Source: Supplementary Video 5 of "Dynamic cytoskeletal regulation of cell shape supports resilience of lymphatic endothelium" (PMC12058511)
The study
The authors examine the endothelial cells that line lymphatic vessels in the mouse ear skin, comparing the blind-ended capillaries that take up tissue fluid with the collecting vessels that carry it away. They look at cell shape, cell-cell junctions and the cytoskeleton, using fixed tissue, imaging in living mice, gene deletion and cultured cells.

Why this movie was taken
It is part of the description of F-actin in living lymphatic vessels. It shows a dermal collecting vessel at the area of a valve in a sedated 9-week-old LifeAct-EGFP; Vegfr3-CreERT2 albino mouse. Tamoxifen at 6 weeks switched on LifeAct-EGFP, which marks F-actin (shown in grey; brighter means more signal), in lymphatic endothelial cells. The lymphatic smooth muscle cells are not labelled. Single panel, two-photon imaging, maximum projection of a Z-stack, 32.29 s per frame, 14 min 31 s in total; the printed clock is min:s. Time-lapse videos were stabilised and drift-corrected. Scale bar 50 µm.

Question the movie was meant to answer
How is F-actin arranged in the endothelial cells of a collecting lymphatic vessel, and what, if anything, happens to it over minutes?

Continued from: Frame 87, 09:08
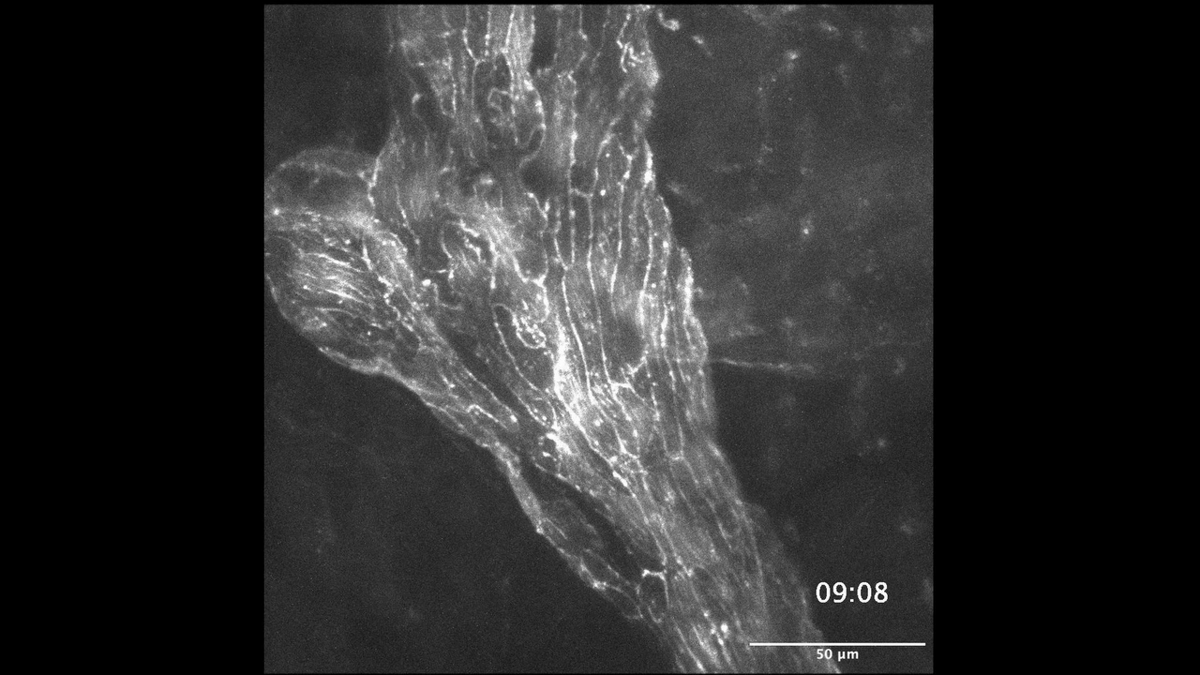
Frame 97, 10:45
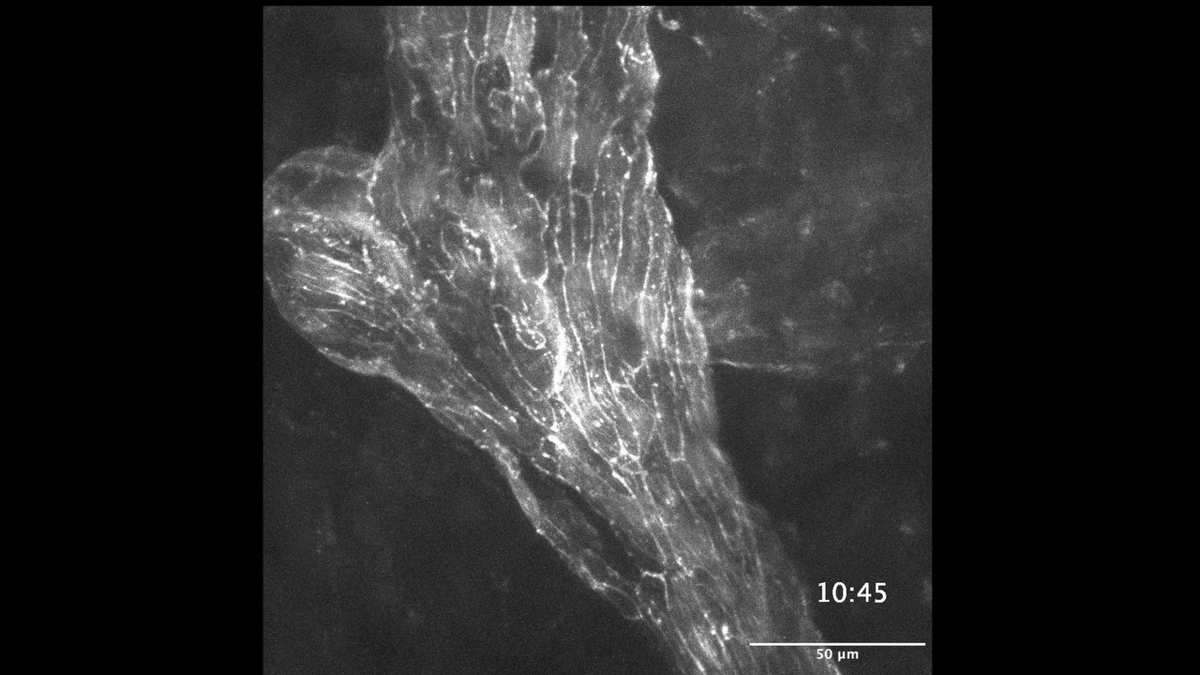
The endothelium continues a slow, one-way drift in depth through this interval, and most visible F-actin changes follow it. By 10:45 the upper part of the dense mid-vessel bundle is a more solid streak again, while the beaded lines toward the bulge thin out. The rim of the bulge and the probable second vessel beyond the opposite wall brighten gradually. Similar changes ran in the same direction during the first minutes, so this looks like the same drift repeated after the 06:27–07:32 jump, not cables being lost and rebuilt. Slow settling of the tissue is a likely cause; breathing would average out within each blended picture.

The convoluted cluster on the bundle's flank keeps its basic loop through 10:13, then loses several puncta and inner folds, leaving a simpler curved contour. Cortical actin may be disassembling there, but the simultaneous depth change makes this uncertain.

The long junctional lines and their branch points keep their layout beside these changes, and the bulge's fibres keep their orientation, so neither cell rearrangement nor sustained constriction is evident.

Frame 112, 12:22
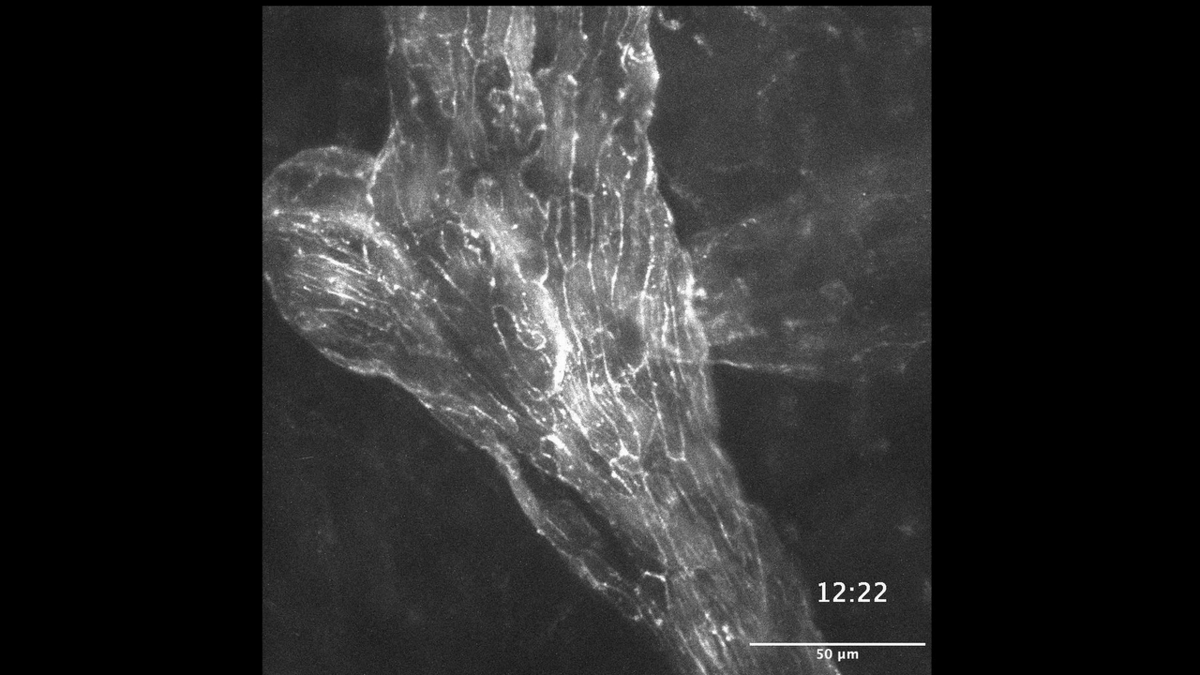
The endothelium keeps drifting slowly in depth, replaying views from the first minutes while its borders stay put. The dense mid-vessel bundle remains solid and the lower part of the spindle-shaped cell's beaded outline fades. By 11:50 a straight oblique line sharpens near the bulge, where the line followed until 06:59 had been, so its loss then was mainly a change of view. Across the bundle, short curved strands and rungs build up between long lines from 11:18 to 12:22, but almost the same strands were there at 02:41. They are therefore probably persistent structures returning to view rather than new actin.

A better candidate for remodelling lies farther along, at the tapered end of a cell between fixed borders. A Y-shaped border junction holds its place while the small net of puncta beside it tidies into a loop and the neighbouring bright bar thins. Cortical F-actin may be reorganising at this cell tip, with the drift still a possible contributor.

The simplified contour on the bundle's flank keeps its loop for these 97 s. The long lines and their branch points hold, so cell contacts appear stable, with no visible constriction.

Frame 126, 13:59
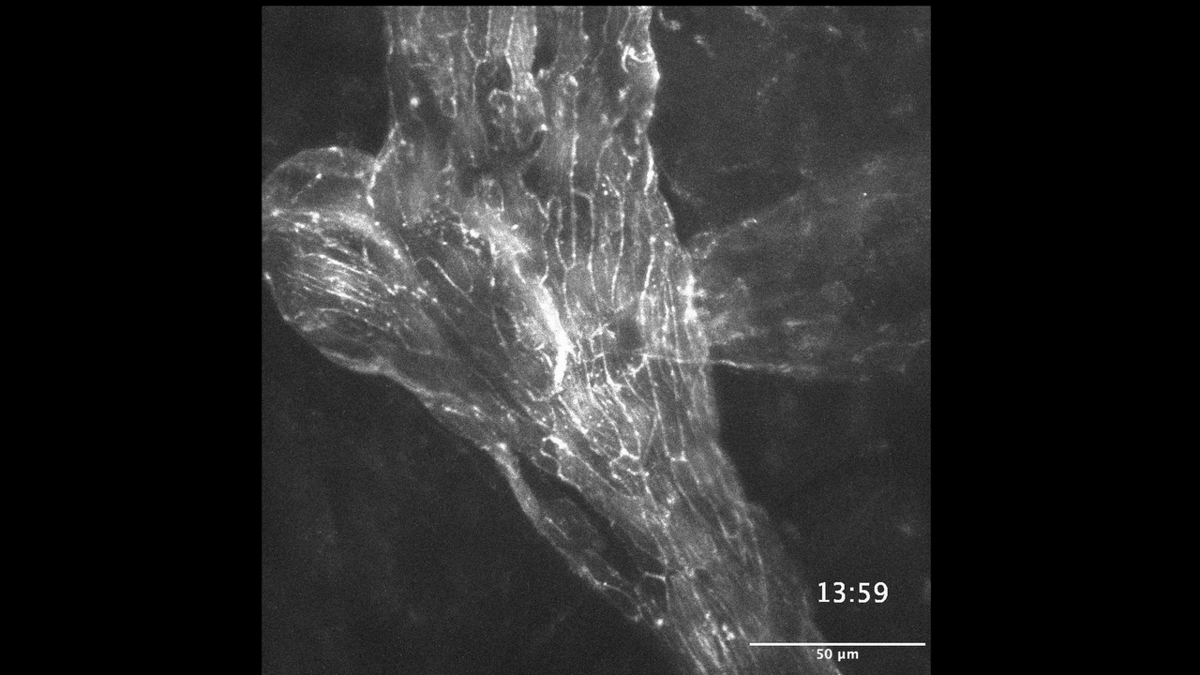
The endothelium drifts on toward the view it had just before the 06:27 jump, again revealing structures in the order seen earlier. The oblique line near the bulge gains a curved end by 12:54, then an upturned hook that is clear by 13:59, closely matching its shape at 05:55. The cap and hook are therefore probably parts of a persistent, curved cell border moving in and out of view. In step with this, the dense bundle looks broader and the spindle-shaped cell's outline fades. The loop on the bundle's flank opens and then nearly vanishes, so its loss cannot be assigned to disassembly. The star-like strands and ladder-like rungs across the bundle also sharpen, much as they did around 02:41–03:46.

Local remodelling is better supported at two small sites. Past the bundle's end, the hook keeps its thick limb and its thinner limb curls round into a more closed loop by 13:26. At the tapered cell end, the bright bar breaks up and a closed loop forms beside the fixed Y-shaped junction, unlike the separate short pieces seen there at 05:55. Cell contacts and the bulge's fibres persist, with no visible constriction.

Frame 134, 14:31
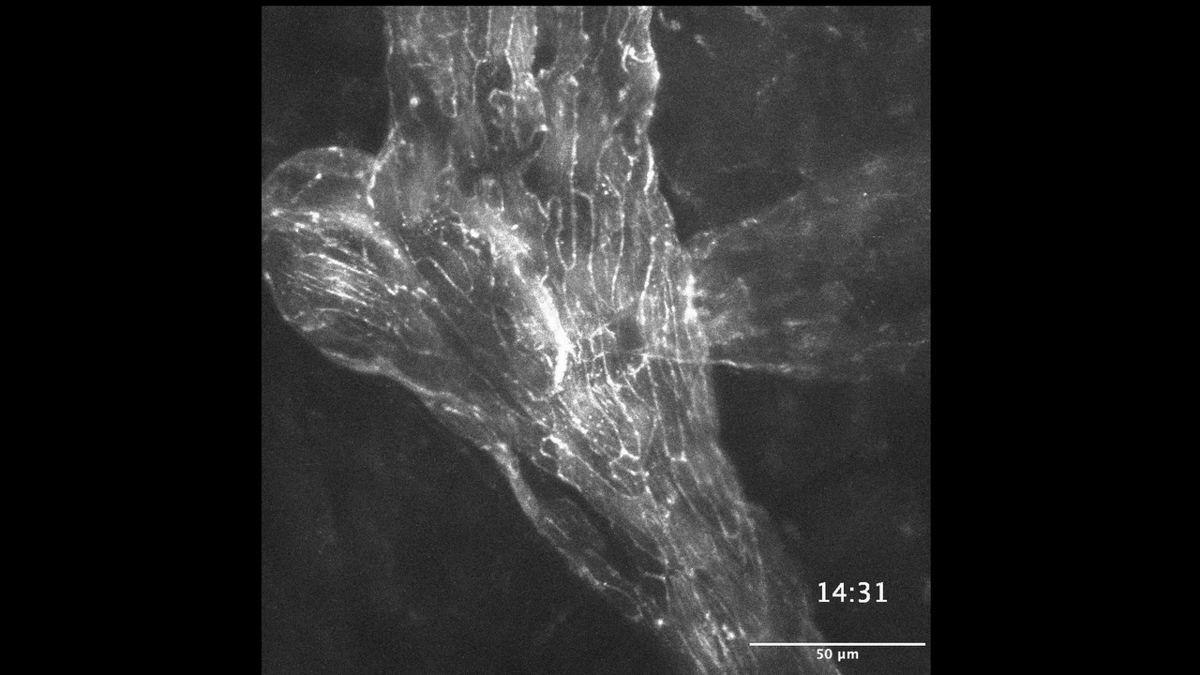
The endothelium holds its cell layout over this last 32 s, and little changes, partly because the two pictures share most of their scans. The oblique line near the bulge keeps its cap and hook and the dense bundle keeps its solid form, which supports a persistent border that had moved out of view rather than being rebuilt.

Across the bundle, the rungs form a small box-like mesh between long lines that stay put, and past the bundle's end the nearly closed ring, about 5 µm wide, keeps its bright cap. Both were already present at 13:59. The ring differs from the open hook at 05:55, in a similar view, so cortical actin there has probably been reshaped over minutes; nothing shows uptake.

Over the whole movie, long, probably junctional lines and the bulge's stress-fibre-like bundles persist for over 14 minutes. Most finer changes follow a depth drift that runs twice in the same direction, leaving convincing remodelling at only a few small cortical sites. No cell exchanges contacts. The vessel shows no sustained constriction; its walls instead move apart by about 1.5–2.5 µm in places, much of it early, as slow relaxation or settling would do.

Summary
Collecting lymphatics carry lymph onward through a sealed endothelial tube that muscle pumping stretches, with valves opposing backflow. In this collector, elongated endothelial cells hold their layout from 00:00 to 14:31, outlined by long, probably junctional F-actin lines. Stress-fibre-like bundles in the bulge also persist, so contacts and load-bearing actin appear stable over minutes.

Finer actin seems to change throughout, but most of this is a change of view. The tissue drifts slowly in depth until 05:55, jumps back once (blended over 06:27–07:32), then drifts the same way again to 14:31. The oblique line's cap and hook, the solid bundle and the strands across the bundle recur with that drift, so they are probably lasting structures. Local remodelling survives this check at a few small sites: the thick limb of the hook, faint at 00:00–01:36, is bright by 05:55 and stays bright through the jump. No cell exchanges contacts, and no sustained constriction is visible; the walls creep apart by about 1.5–2.5 µm in places.

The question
The movie answers this partly. Arrangement is fairly clear: F-actin follows long, mostly straight borders of elongated cells, with puncta, fine cortical strands and parallel fibres in the bulge (00:00, 07:32, 10:45). Capillary cells, by contrast, are known to be oak-leaf shaped, and collectors have continuous zipper-like junctions [PMC7274196]. Without a junction marker, calling the lines junctional is an inference.

Over minutes, the framework persists and only small cortical sites are convincingly reorganised. The rate is not resolved: each picture blends about three scans, roughly 1.5 min, which also hides contractions lasting seconds. LifeAct does not reveal subunit exchange beneath stable lines. A faster single-plane recording of the central region is described by the authors as showing stable cortical actin despite vessel contractions; there too, borders persist while a folded cell tip changes. This movie covers one vessel segment and contains no capillary for comparison.

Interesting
1. The valve region passes through the same sequence of views twice, separated by one jump (00:00–05:55; 07:32–14:31). A probable second labelled vessel beyond the opposite wall brightens, drops and brightens again with it, so I am confident that the tissue moved relative to the imaged depths. Settling, a change of focus or slow vessel tone is a guess. Faster volumetric imaging with smooth-muscle, matrix and flow labels would separate these.

2. One patch beside the bundle has convoluted, looped F-actin among straight borders. In broadly similar views it goes from ribs (00:00–02:09) to small loops (07:32–09:08). It could be a lobed border, overlapping edges or leaflet insertion; confidence is low. VE-cadherin, PROX1 and integrin-α9 staining, with single-cell labelling, would test this.

3. An actin ring or hook past the bundle's end (01:36, 03:46, 14:31) and a loop at a cell's tapered end (05:55 against 14:31) are the best cases of remodelling. Folds or ruffles where cell ends overlap would fit; I am moderately sure of the change, but unsure of its function. Junction and membrane reporters, a fluid tracer, and Arp2/3 or Rac inhibition would help.

